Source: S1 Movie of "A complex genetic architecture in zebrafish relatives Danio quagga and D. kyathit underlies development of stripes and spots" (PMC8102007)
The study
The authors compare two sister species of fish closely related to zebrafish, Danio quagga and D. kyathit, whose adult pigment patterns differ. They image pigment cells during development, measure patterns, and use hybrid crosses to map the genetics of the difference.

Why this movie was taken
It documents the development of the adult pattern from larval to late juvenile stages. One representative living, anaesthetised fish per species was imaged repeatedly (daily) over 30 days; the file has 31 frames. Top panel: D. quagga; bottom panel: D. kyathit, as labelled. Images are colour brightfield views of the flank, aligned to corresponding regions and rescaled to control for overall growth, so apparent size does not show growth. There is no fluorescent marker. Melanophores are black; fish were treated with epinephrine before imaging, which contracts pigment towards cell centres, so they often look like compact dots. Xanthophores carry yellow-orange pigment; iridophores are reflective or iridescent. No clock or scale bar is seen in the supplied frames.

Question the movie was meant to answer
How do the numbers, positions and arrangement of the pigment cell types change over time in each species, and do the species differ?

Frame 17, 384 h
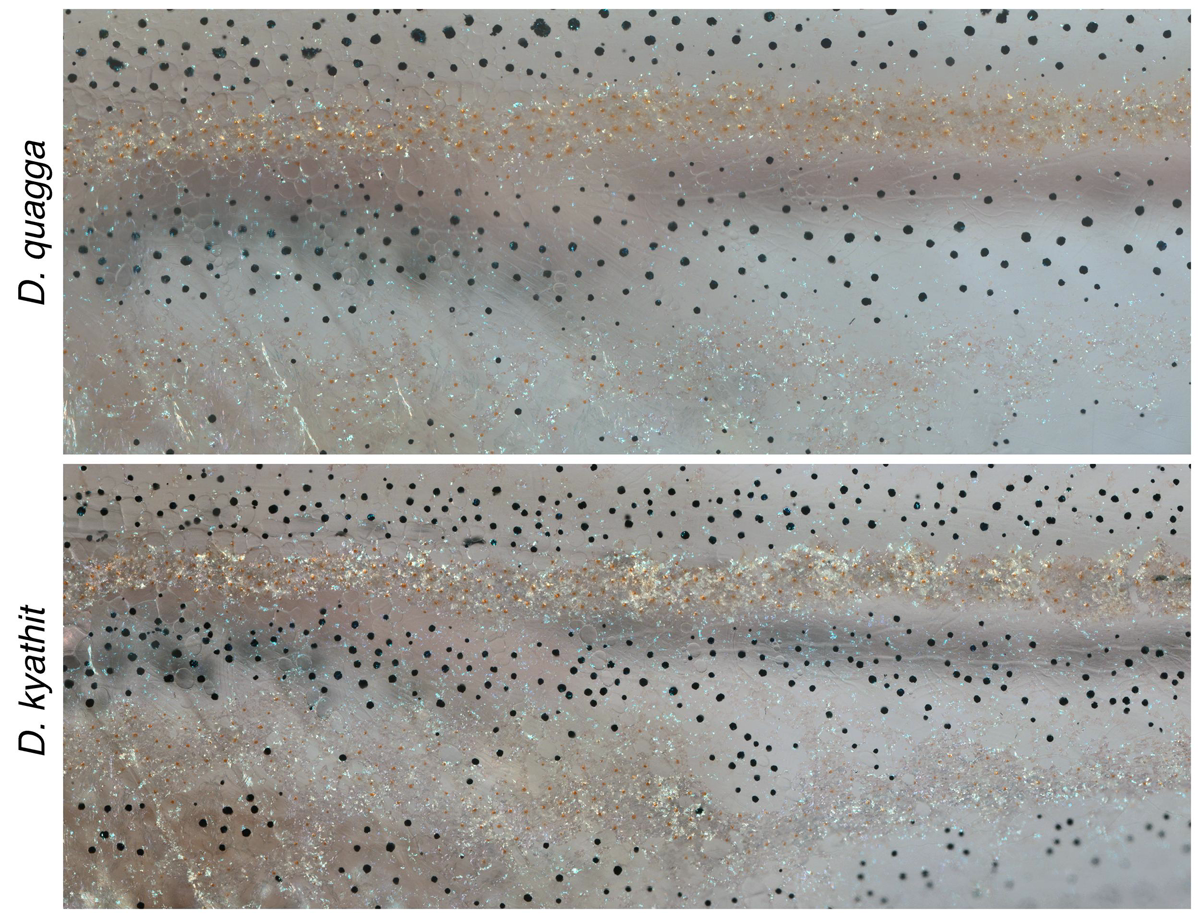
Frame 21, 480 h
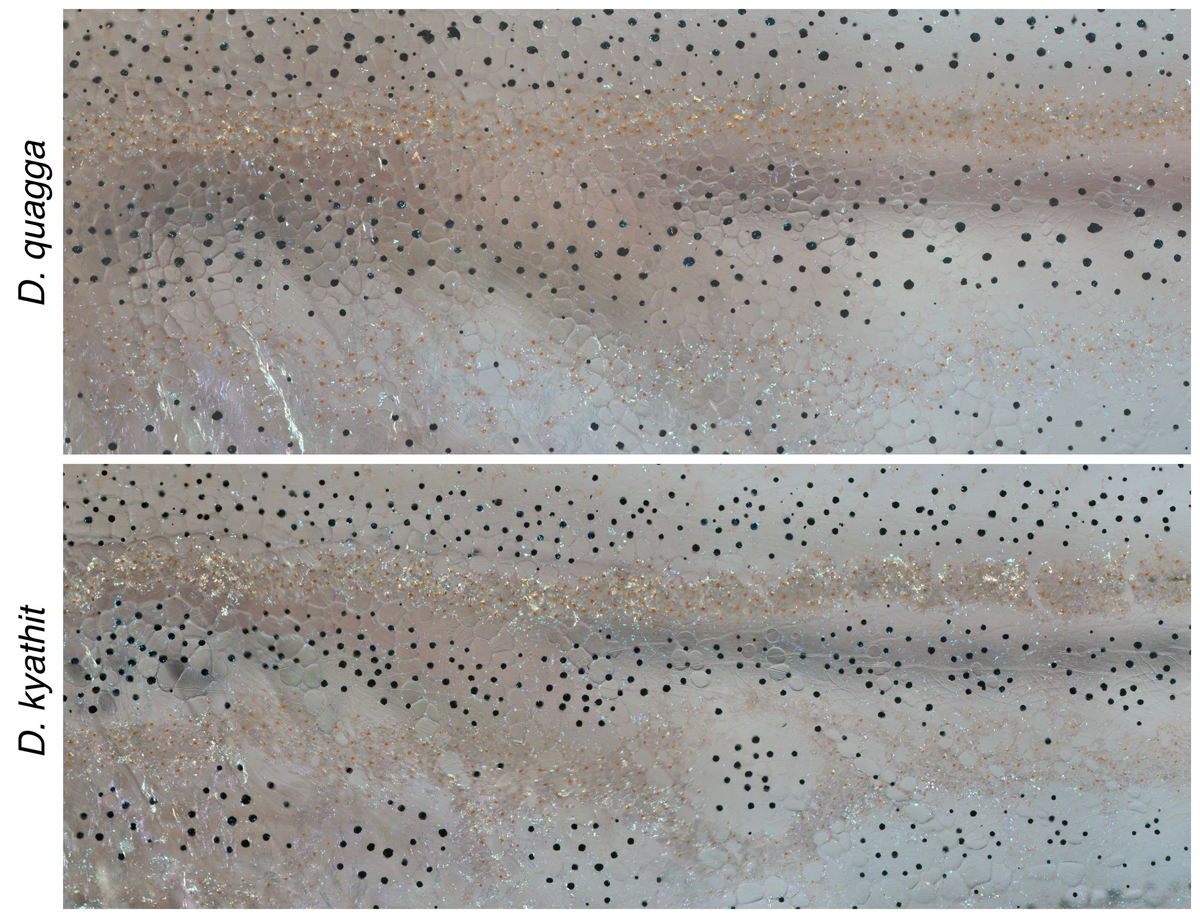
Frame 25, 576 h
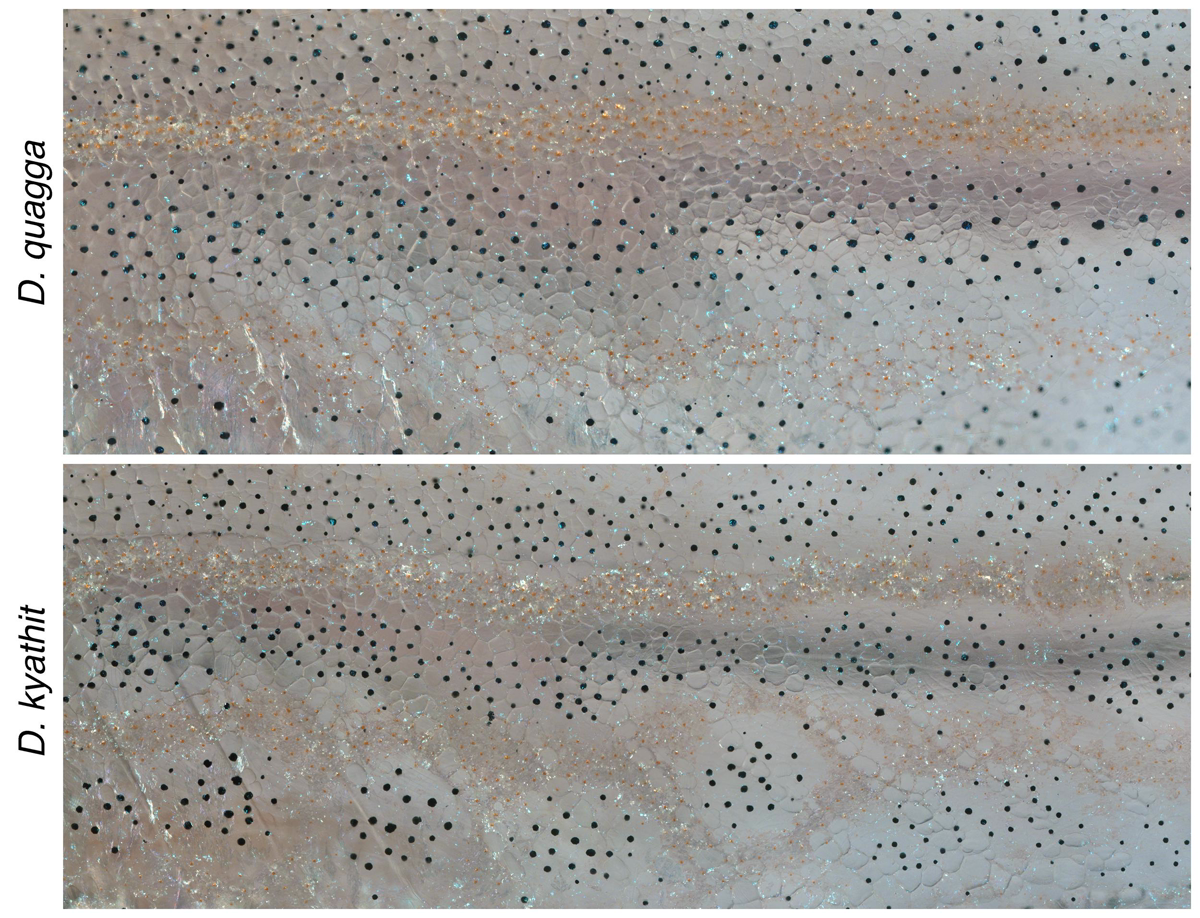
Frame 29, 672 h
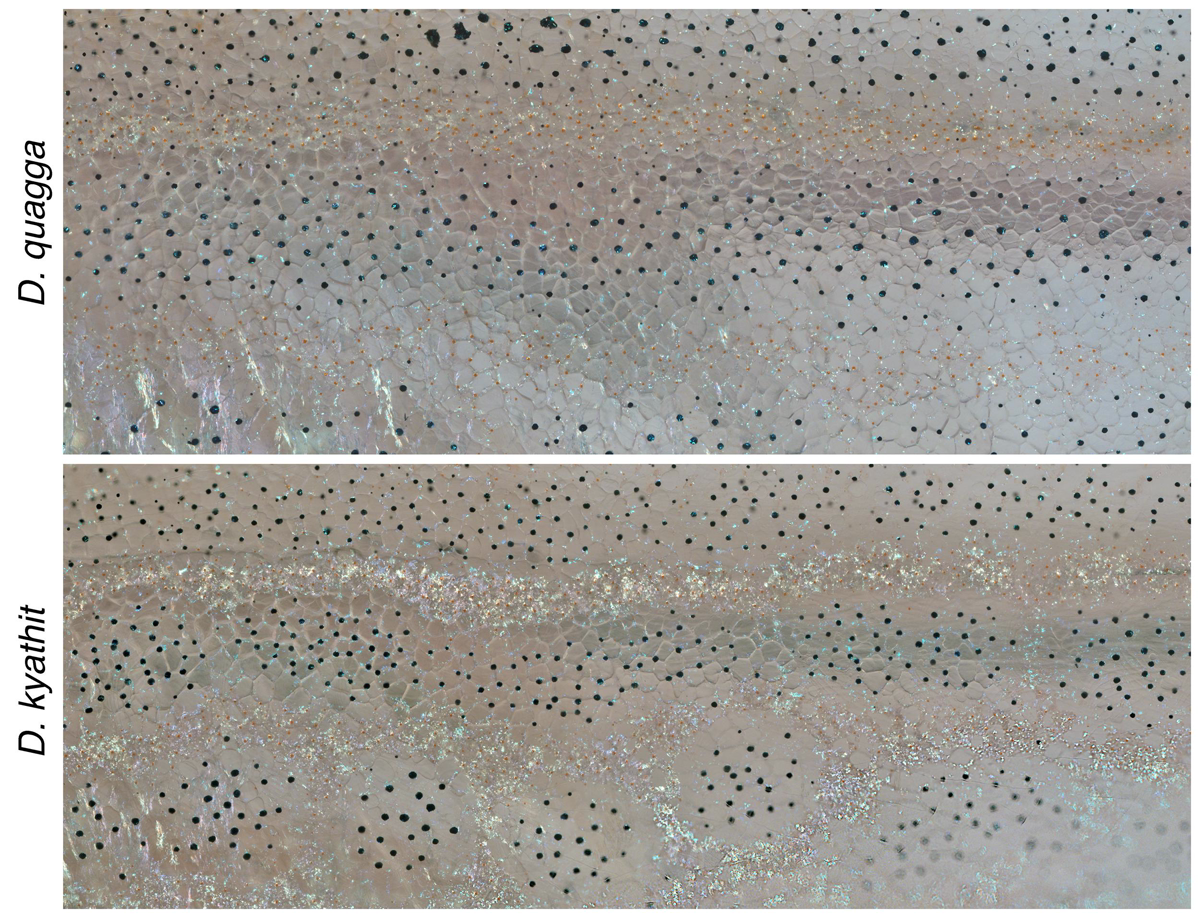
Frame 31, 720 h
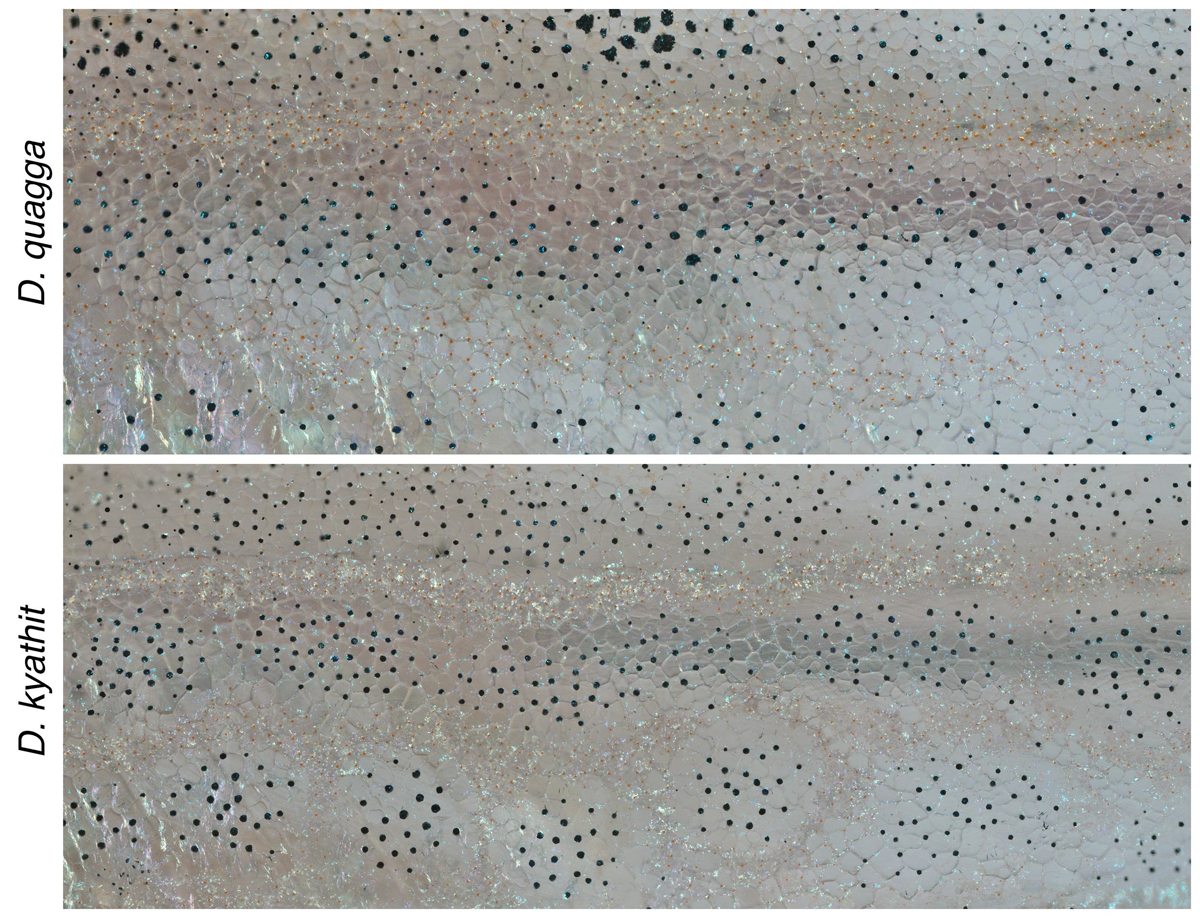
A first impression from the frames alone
Xanthophores may be arranged along the borders of the polygonal cells. As the probable adipocytes form a polygonal sheet, many orange spots in the close-ups appear on polygon edges or corners, and the orange network in the wider view looks partly cellular. Some spots lie elsewhere, and no overlap test was done. Inference: vessels, matrix or ridges between adipocytes could guide xanthophores, or adipocytes could compress them into the grooves. This would be a tissue-level influence on pattern beyond interactions among pigment cells. Optical edges could create part of the impression.

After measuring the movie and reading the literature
Orange pigment cells avoid centres of probable fat cells
In one striped Danio fish, orange pigment cells mostly sit along the seams between large clear cells (probably fat cells) rather than over their centres, and many of these pigment cells were there before the clear cells closed into a sheet; what causes the fit is untested.

First, what is missing or came out against. No lipid, vessel or matrix label and no depth exist here, so adipocyte identity, guidance and compression cannot be tested. A test for local movement of xanthophores off adipocyte centres did not show it: carrying frame-22 positions forward with the tissue alone put 2 of 28 tracked cells in clear-cell cores, against 0 of 28 for real positions. Its power was low. Only one D. quagga was counted.

What is seen: xanthophore spots avoid the centres of the clear polygonal cells. In frame 31, 2 of 101 spots lay in the cores of 94 outlined cells; rigid shifts of the same spot pattern put 21% there on average and never below 8.7%. My outlines favour clean cells and inflate this, as a missed overlap in frame 25 proves. Blind scoring with hidden decoys agrees more weakly: 23 of 40 spots against 13 of 40 decoys on borders, 3 against 9 inside, many unreadable, p=0.042. Iridophore specks were depleted in cores (20 of 295 pixels against 32% by area), but a mean-radius test was not significant in two of three subregions.

The pigment cells were not all recruited to a finished network. Spots and specks occupy the band in frames 15-17, when clear cells are few; these enlarge from isolated round cells and later tile. Of 157 spots in frame 22, 59 could be followed to frame 31 and 56 returned to the same cell when followed backwards; 28 of these were in the counted region and none ended in a core. One followed xanthophore lay over an enlarging clear cell for several days, so the two can overlap.

The simplest reading is that probable adipocytes fill the space around pigment cells already present. A shared, earlier substrate fits nearly as well, and sorting or guidance stays open. The claim of a tissue-level influence on stripe pattern is not supported: the band precedes the sheet, and polygons also lie under dark stripes.

The source paper pictures the polygons in Figs 1, 4 and S4 without comment in what I read; S3 plots xanthophore number and pigment size, not position. The nearest opened paper, an adipose atlas, notes prominent iridophores at one dorsal depot. The cell-scale placement is what remains new, subject to limited literature access. A lipid dye with a xanthophore label, imaged confocally in lean and fed fish, would decide it.

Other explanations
1. Shared substrate: pigment cells and adipocytes occupy complementary hypodermal patches laid down earlier. For: frames 15-17 already show gaps in the pigment haze; tracked cells needed almost no relocation. No stroma label. Probability 0.2.
2. Guidance along vessels, matrix or ridges (first reader's idea). For: spots and specks follow seams. Against: many cells predate the closed sheet. No vessel or matrix label, so not excluded. Probability 0.1.
3. Compression into grooves or local sorting by growing adipocytes (first reader's idea). For: one cell was nearer the lower border of an adipocyte after overlying it (1 cell). Against: 2/28 versus 0/28 in the carried-position test, which had little power. Probability 0.15.
4. Optical or annotation bias. For: a missed overlap in frame 25; 14/40 spots unreadable. Against: the overlying spot stays plainly visible; decoy test p=0.042. Probability that it explains all: 0.2 (probabilities 1-3 are conditional on a real association).
5. Regular spot spacing alone: rejected by shifts that keep the pattern (0 of 404 reached 2/101).
6. Adipocytes set the stripe pattern: against; the band precedes the sheet and the polygons also lie under dark stripes.

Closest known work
Nearest opened: PMC5482999 (passages), zebrafish adipose atlas: 'Iridescent iridophores were especially prominent at aDSAT'. Same: pigment cells noted at a subcutaneous fat depot. Left as new: cell-scale placement of xanthophores along clear-cell borders, and that tracked xanthophores predate the sheet.
PMC8102007 (source, opened): same images, no such relation in passages or legends read.
PMC10495112 (opened, passages): hypodermis supports pigment cells; a stromal layer, not adipocyte geometry.
PMC3667786 (opened, passages): bnc2-dependent tissue environment; no adipocyte geometry.
PMC5155543 (opened, passages): iridophores set xanthophore shape and density; its polygons are convex hulls.
PMC4853480 (search result only): homotypic competition and tiling of pigment cells. PMC5482984 (search result only): Aqp3a through tissue environment.
Searches 22-24, 31-32, 36-37 returned no paper on pigment cells on adipocyte borders; they cover open titles and abstracts only, and classic hypodermis electron microscopy was not found there.

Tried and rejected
Automatic ridge map with spots filled in: failed its negative control. Frame-25 ellipse result: not relied on. Relocation test against smooth tissue flow: no clear difference among tracked cells, low power. Newly appearing cells: 0/11 in cores, too few to compare with old ones. Melanophores: 6 near cells. Iridophore mean-radius test: not significant in 2 of 3 subregions. D. kyathit and the primary interstripe: inspected by eye only, no usable count. My first draft gave 95 cells; the count is 94.

